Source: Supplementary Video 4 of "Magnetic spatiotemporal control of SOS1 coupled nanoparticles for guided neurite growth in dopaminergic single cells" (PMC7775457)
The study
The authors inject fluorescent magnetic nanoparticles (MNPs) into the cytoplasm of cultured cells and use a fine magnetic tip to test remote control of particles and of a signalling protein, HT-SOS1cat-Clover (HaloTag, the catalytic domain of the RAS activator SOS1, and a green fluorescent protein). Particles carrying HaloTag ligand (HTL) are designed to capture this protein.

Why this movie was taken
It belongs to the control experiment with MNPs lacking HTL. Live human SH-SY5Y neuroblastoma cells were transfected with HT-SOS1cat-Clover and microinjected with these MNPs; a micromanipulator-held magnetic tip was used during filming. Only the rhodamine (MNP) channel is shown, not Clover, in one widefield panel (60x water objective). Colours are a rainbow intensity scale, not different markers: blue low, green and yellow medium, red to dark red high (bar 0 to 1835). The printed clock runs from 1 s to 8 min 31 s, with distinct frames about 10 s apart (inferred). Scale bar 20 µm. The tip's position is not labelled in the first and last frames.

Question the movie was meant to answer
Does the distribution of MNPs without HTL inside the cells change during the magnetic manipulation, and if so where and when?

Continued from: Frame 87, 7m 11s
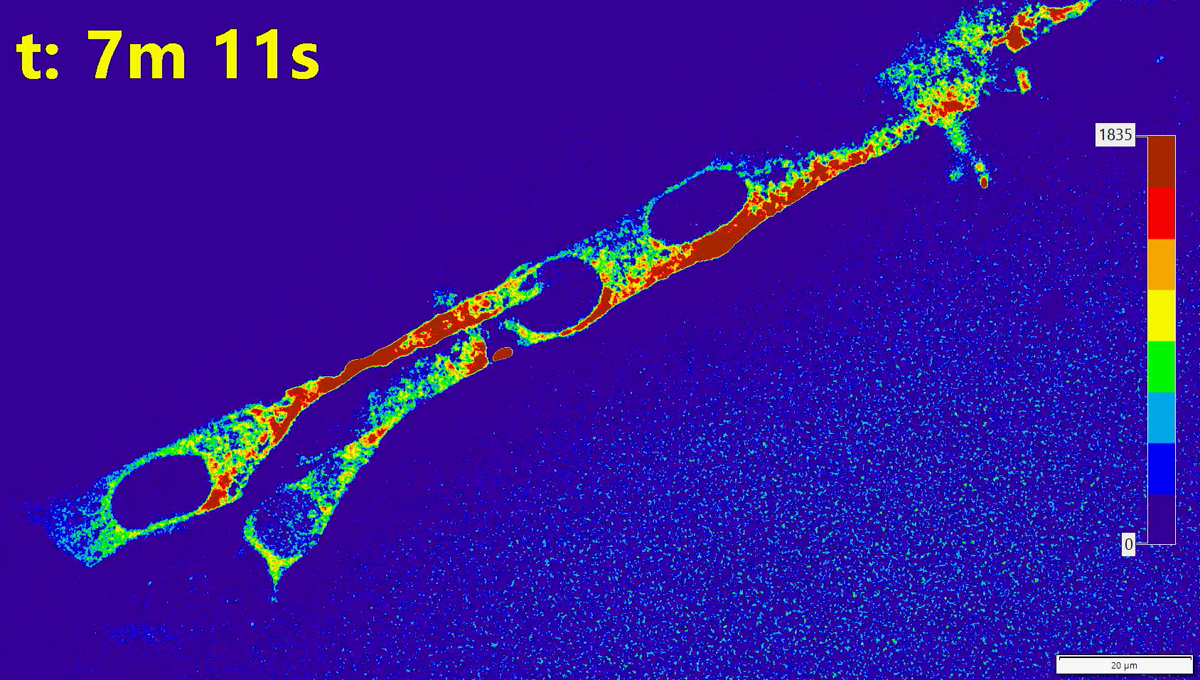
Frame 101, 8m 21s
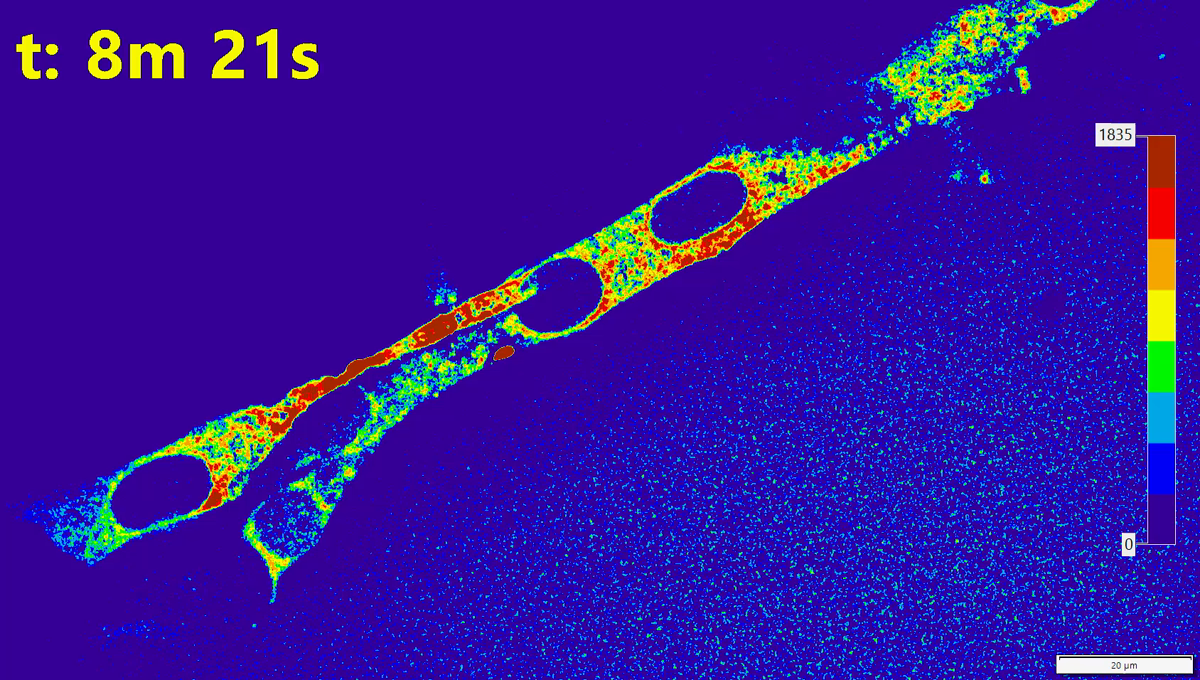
The particles are diffusing back through the cytosol, and with the pull gone the magnetic gradient is largely collapsing. Around the uppermost nucleus of the close pair, the flank band thins and breaks into mottled signal, while the opposite perinuclear rim brightens steadily. That gain rules out bleaching alone and shows that the packing there was reversible. Most of the change occurs by about 7 min 41 s, with a time constant of 20 to 25 s, as expected when a gradient flattens. Crossing roughly 10 µm in under a minute suggests diffusion near 1 µm²/s, a rough estimate. Magnetoferritin particles injected into HeLa cells relaxed more slowly, over about 3 min (PMC8471295).

In the uppermost cell, particles refill the body as the thin processes' signal fades, leaving a weakened end bead and a short isolated segment. The lower-left cell's narrow process stays densely filled, probably because particles must escape along its length. Its Clover-expressing neighbour loses its flank band but stays dim, with roughly 60% of its starting signal, so its particles have not simply returned. The small dense spot below the second nucleus also persists and the emptied cytoplasm beside it refills little, which suggests aggregated or enclosed particles. Nuclei still exclude particles.

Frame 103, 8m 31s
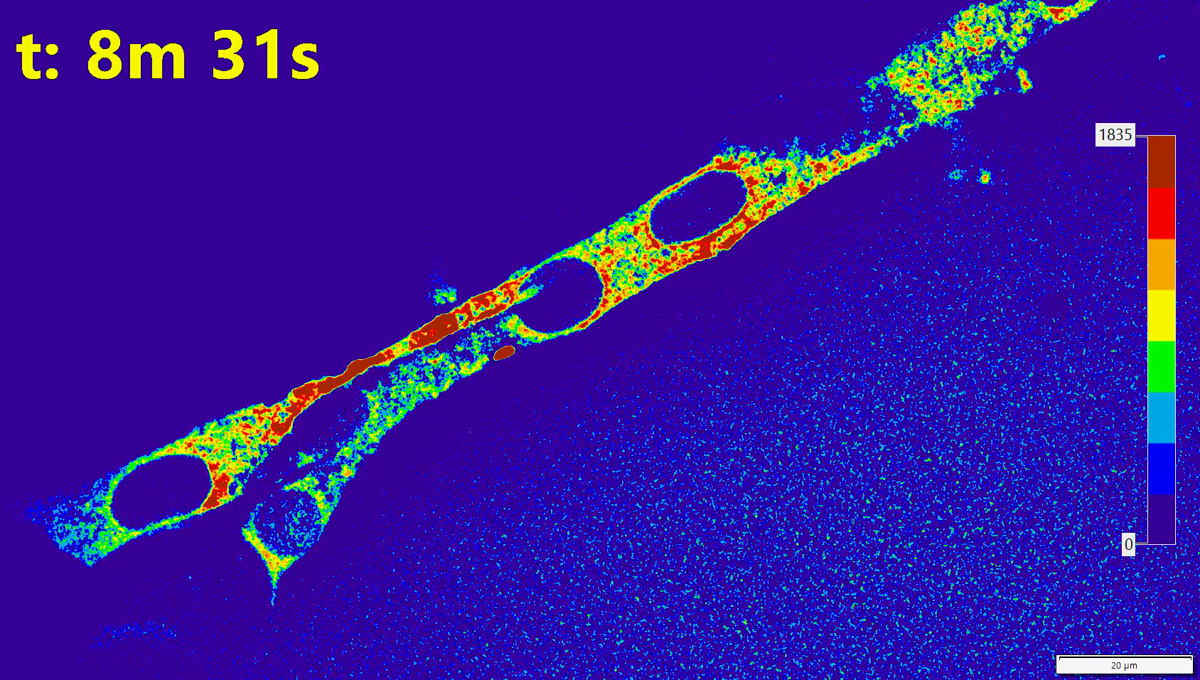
The particles hold nearly the same arrangement over these last 10 s, so diffusion has already removed most of the gradient that can relax quickly. The flank band below the uppermost nucleus of the close pair becomes only slightly thinner and more mottled, and its opposite perinuclear rim stays filled. This residual asymmetry may reflect slow exchange around the nucleus, or simply thicker cytoplasm there.

The lower-left cell's narrow process and the small dense spot below the second nucleus stay packed, which fits slow escape along a thin tube and particles that are enclosed or aggregated. Fine edges and speckle shift in several cells and in the background together, probably from a slight focus change rather than transport.

Overall, particles without HTL moved toward the inferred tip side within about a minute and largely spread back after its apparent withdrawal. HTL is therefore not needed for particle movement; whether HT-SOS1cat-Clover stayed behind cannot be judged from this channel.

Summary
The MNPs in these SH-SY5Y cells behave as largely mobile cytosolic particles: magnetic pull, diffusion, crowding, organelles and membranes set where they collect, and nuclei exclude them. At 1 s they fill the cytoplasm in a mottled pattern without a shared bias. From about 41 s they drift toward one flank, forming a nearly continuous band by 1 min 11 s that is close to steady by 2 min 11 s. Packing then continues slowly, including in a narrow process of the lower-left cell that overlaps its neighbours. By 3 min 11 s the crowded end of one thin process of the uppermost cell has very probably torn off toward the tip, and that process then refills. Between 5 min 31 s and 5 min 41 s the probable tip-borne material jumps toward the lower cells; the main gradient then steepens and the uppermost cell's thin processes rearrange. That material vanishes by 7 min 11 s, probably as the tip withdraws. Particles then spread back, mostly by 7 min 41 s, although the lower-left process stays packed and its neighbour stays dim to 8 min 31 s.

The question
Yes, MNPs without HTL redistribute during the manipulation. Comparing 1 s with 1 min 11 s and 2 min 11 s shows enrichment along the flank of the two upper nuclei and depletion opposite: the flank-to-opposite ratio beside the uppermost nucleus rises from about 1.8 to 3 and then 5. It reaches about 9 at 6 min 31 s and falls to 3 by 8 min 31 s. The response is uneven, strongest there, in the uppermost cell and in the lower-left process. In the companion Clover recording of the same cells, the same ratio only creeps from about 1.9 to 2.3, so neither thickness nor focus explains the particle shift, and HT-SOS1cat-Clover shows no comparable move. The movie answers clearly where and when particles move. It answers the magnetic cause only partly, because tip position is inferred and no tip-free control is shown.

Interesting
First, the lower-left cell's narrow process stays packed about 80 s after apparent release, while the flank band relaxes with a time constant near 20 to 25 s. Slow diffusion along a long tube is likely (moderate confidence), but crowding or aggregation could contribute. Longer imaging with a membrane marker, plus photobleaching inside the process, would separate these.

Second, a dense spot below the second nucleus separates from the flank band by 2 min 11 s and remains compact at 8 min 31 s, while the band beside it disperses. Clover is not concentrated there, so particles are more likely aggregated or enclosed within the cell than held in a bulge of cytosol (low to moderate confidence). A membrane dye and photobleaching would show whether the spot still exchanges with the cytosol.

Third, the lost process end appears in the companion recording as a moving spot containing Clover, so the pull can probably detach a piece of cell with its cytosol (moderate to high confidence). The first process later draws out a thread and recoils by about 3 µm on release, which fits crowded particles stretching a membrane tether (moderate confidence); movement of particles inside a fixed process could look similar. Membrane and actin imaging during graded magnetic pulls, with a tip-only control in uninjected cells, would test this.

